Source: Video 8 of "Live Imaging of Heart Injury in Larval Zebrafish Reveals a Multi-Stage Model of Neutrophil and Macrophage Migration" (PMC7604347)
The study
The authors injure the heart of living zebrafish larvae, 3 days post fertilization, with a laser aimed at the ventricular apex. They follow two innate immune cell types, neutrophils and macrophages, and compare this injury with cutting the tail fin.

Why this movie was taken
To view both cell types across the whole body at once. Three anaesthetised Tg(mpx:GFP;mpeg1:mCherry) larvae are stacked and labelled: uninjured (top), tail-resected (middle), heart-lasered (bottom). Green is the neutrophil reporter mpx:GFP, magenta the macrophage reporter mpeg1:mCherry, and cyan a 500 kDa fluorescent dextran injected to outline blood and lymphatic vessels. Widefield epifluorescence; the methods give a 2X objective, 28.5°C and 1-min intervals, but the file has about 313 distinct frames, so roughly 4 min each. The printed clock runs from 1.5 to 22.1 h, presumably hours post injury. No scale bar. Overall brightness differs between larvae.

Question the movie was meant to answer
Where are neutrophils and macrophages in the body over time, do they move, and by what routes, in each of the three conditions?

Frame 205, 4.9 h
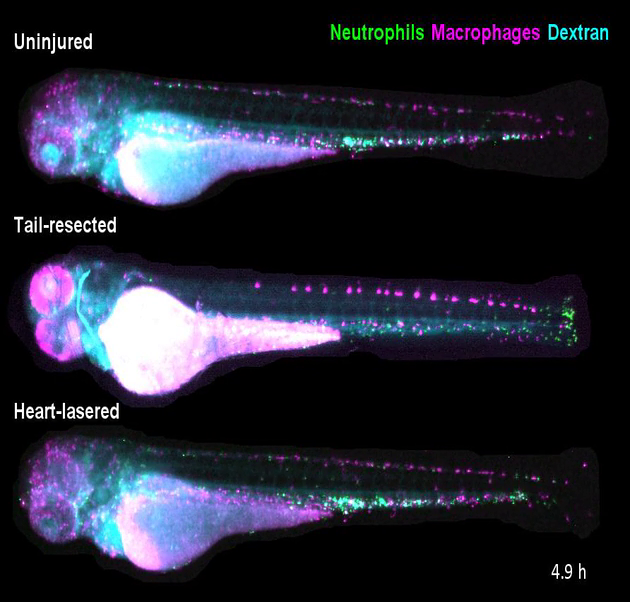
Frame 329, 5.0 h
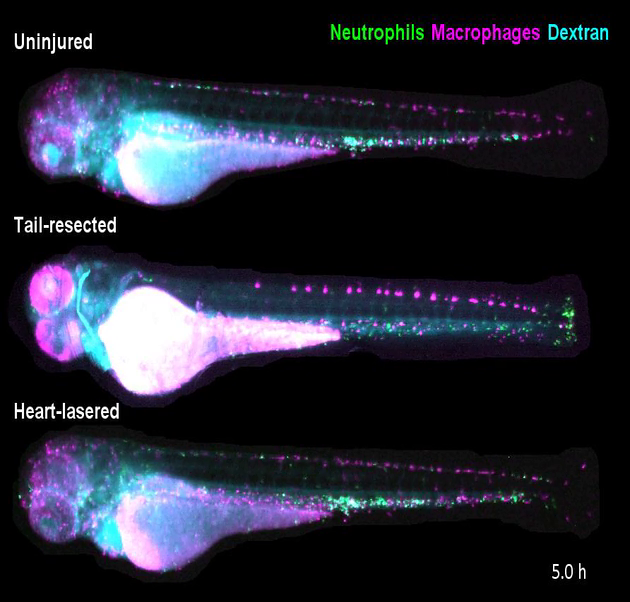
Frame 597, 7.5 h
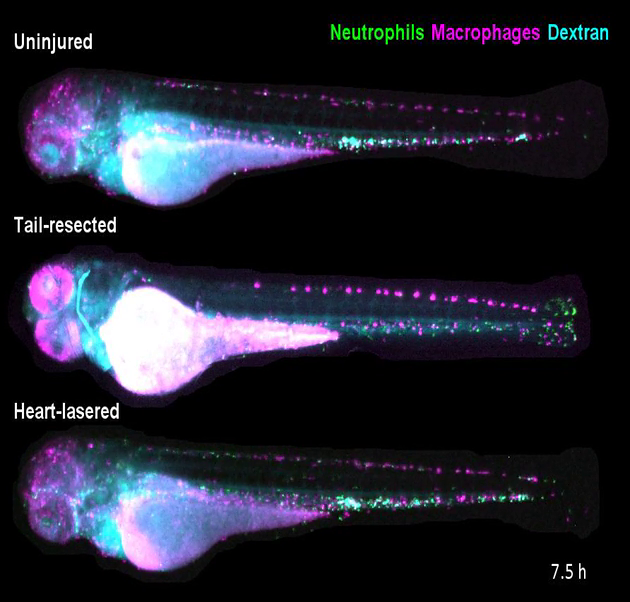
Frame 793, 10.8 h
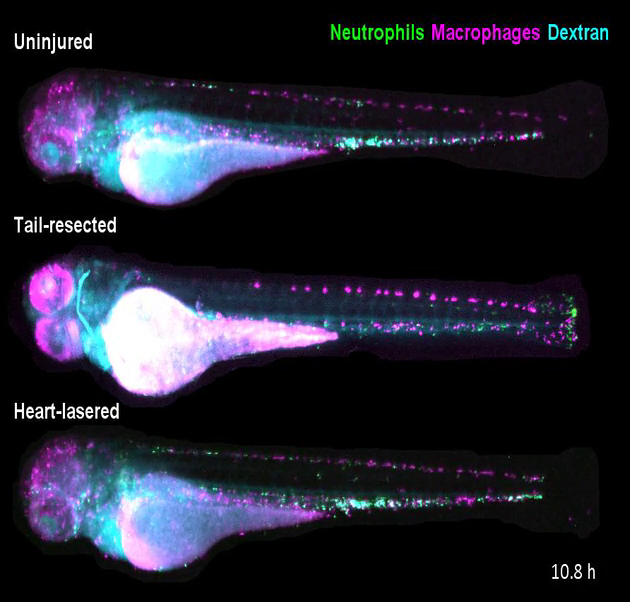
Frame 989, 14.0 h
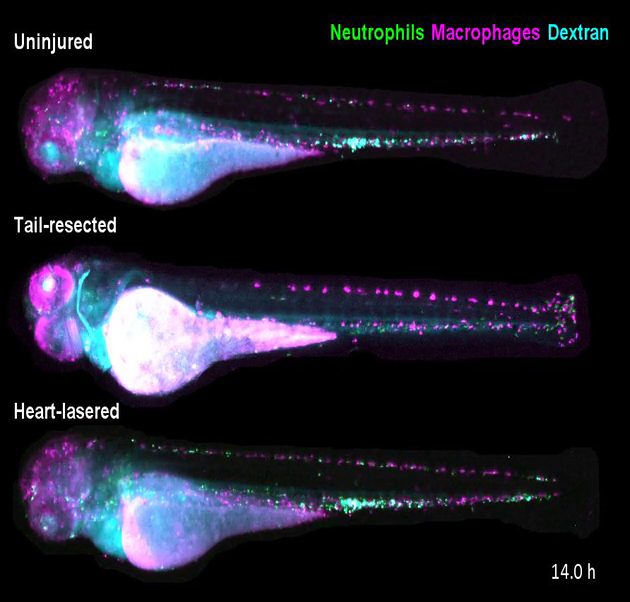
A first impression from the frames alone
The niche end farthest from the cut looks the emptiest. Frames: cells are dense right behind the yolk extension at 1.5 h. By about 10.8-15.9 h this anterior stretch has few cells, while cells farther toward the tail remain and are mostly macrophages. The other larvae form their focus at this same anterior position. Inference: a short-range wound gradient might be expected to empty the nearest niche first. Depletion far from the cut could mean a tailward shift of the whole population, a long-range or blood-borne release signal, or preferential release from one compartment.

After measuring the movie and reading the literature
Tail wound: neutrophil store's far end empties slowly
In the one zebrafish larva with a cut tail, the end of the tail blood-forming tissue farthest from the cut ended the day with the largest loss of neutrophil signal, but it did not clearly empty first, and cells passing through toward the wound can explain why the near end still looked full.

The decisive tests, labelling anterior and posterior niche neutrophils before the cut and repeating in more larvae, cannot be run on this material. One resected larva was filmed; no other movie opened (0 of 3) covers the question.

After a tail cut, neutrophils leave the caudal haematopoietic tissue (CHT), a strip between the yolk extension and the tail. The reader noted that its end farthest from the cut looks emptiest. For the late movie this holds in 1 of 1 resected larva. From 10 to 16 h the anterior quarter keeps 0.59 of its starting neutrophil signal, against 0.76, 0.96 and 1.07 in the quarters nearer the tail; the anterior quarter keeps 1.22 in the uninjured and 0.94 in the heart-lasered larva. Across 72 analysis settings for the late windows it is the most depleted quarter in 69. Macrophages dominate what is left, though their spots also thin to about 0.7.

The early movie does not support 'far end first'. At 4-5.5 h, when the wound is filling fastest, the anterior quarter is the most depleted in only 7 of 36 settings, mainly when pixels beside the shrinking yolk tip are included. The three anterior quarters fall together, then the far end goes on declining. This came out against my own first account, which I have corrected. Other evidence against a strong effect: the second quarter loses no more than in the uninjured larva, the heart larva approaches the same late anterior ratio at one start position (0.65 against 0.61), and dextran puncta brighten the anterior focus of the other larvae.

Seen: neutrophils near the wound move tailward between 1.5 and 6 h, while the anterior half shows no net direction. Inferred: the near end is refilled by passing or gathering cells, whereas nothing refills the far end. That ordinary account needs no special distant signal. It does not readily explain continued anterior loss after the wound neutrophil signal has dropped. Exit by blood is possible, since the paper counts circulating neutrophils after tail cut, but crowding may hide slow crawling; the route is untested.

The paper already reports CHT depletion after tail cut (Fig 4A,C) and brackets a partly emptied peri-cloacal CHT at 3 h (Fig 5B). It does not compare the two ends. The nearest other paper opened, PMC10427629, reports recruitment regardless of distance and vascular travel of CHT neutrophils. What remains is a late axial profile in one animal: real in the pixels, modest in interest, cause unknown.

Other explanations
1. Preferential anterior release by a long-range or blood-borne cue, partly via blood (about 8%). For: late anterior-specific deficit; no anterior tailward stream; the paper counts 11.4 +/- 2.7 circulating neutrophils at 6 hpi (Fig 4E). Against: anterior bin is the most depleted in only 7/36 settings at 4-5.5 h, when mobilisation is strongest.
2. Bulk tailward shift of the whole population (about 5%). For: anterior share 0.35 to 0.26; macrophages gain posteriorly and their anterior spots thin. Against: no net tailward neutrophil bias anteriorly.
3. Measurement or anatomy: tilted larva, yolk retraction, compression, different gain, larva-to-larva or developmental differences (about 12%). For: early result depends on 8 px beside the yolk; heart larva approaches the same late ratio at one start position; n=1; dextran puncta inflate the contrast. Against: late result holds in 69/72 settings.
4. Neutrophil death or loss of reporter in the niche: not tested.

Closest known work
PMC7604347 (source, opened): CHT emptying after tail cut, including the peri-cloacal stretch; no axial comparison. PMC10427629 (opened, selected passages): photoconversion with fin transection; rostral and caudal neutrophils both recruited regardless of distance though proximity sets which predominates; CHT-derived cells use matrix in hour 1, matrix and vessels in hours 2-3. It compares rostral with caudal cells, not anterior with posterior CHT. PMC8453019 (opened, selected passages): background on interstitial migration from CHT and Cxcl8/Cxcr2. PMC6684839, PMC8032883, PMC6602581 seen in search lists, not opened. Yoo and Huttenlocher 2011, cited by the source, not found or opened. What is left as new: only the axial profile of late depletion, in one larva.

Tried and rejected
My first statement that anterior loss was mostly over by 4-5 h is withdrawn: it came from the sparse green-minus-blue index and failed the 108-setting check. My statement that anterior macrophages barely changed is narrowed (intensity stable to 16 h, spot counts about 0.7). Raw green profiles rejected (dextran). The synthetic fade control is uninformative by construction. Saturation, annotation frames (removed) and duplicate frames rejected as explanations. The brief's 313 distinct frames looks too low: 416 distinct frames among every-third files imply about 1-min spacing. Motion test detects the visible posterior stream, but its null in the crowded anterior bins is weak.

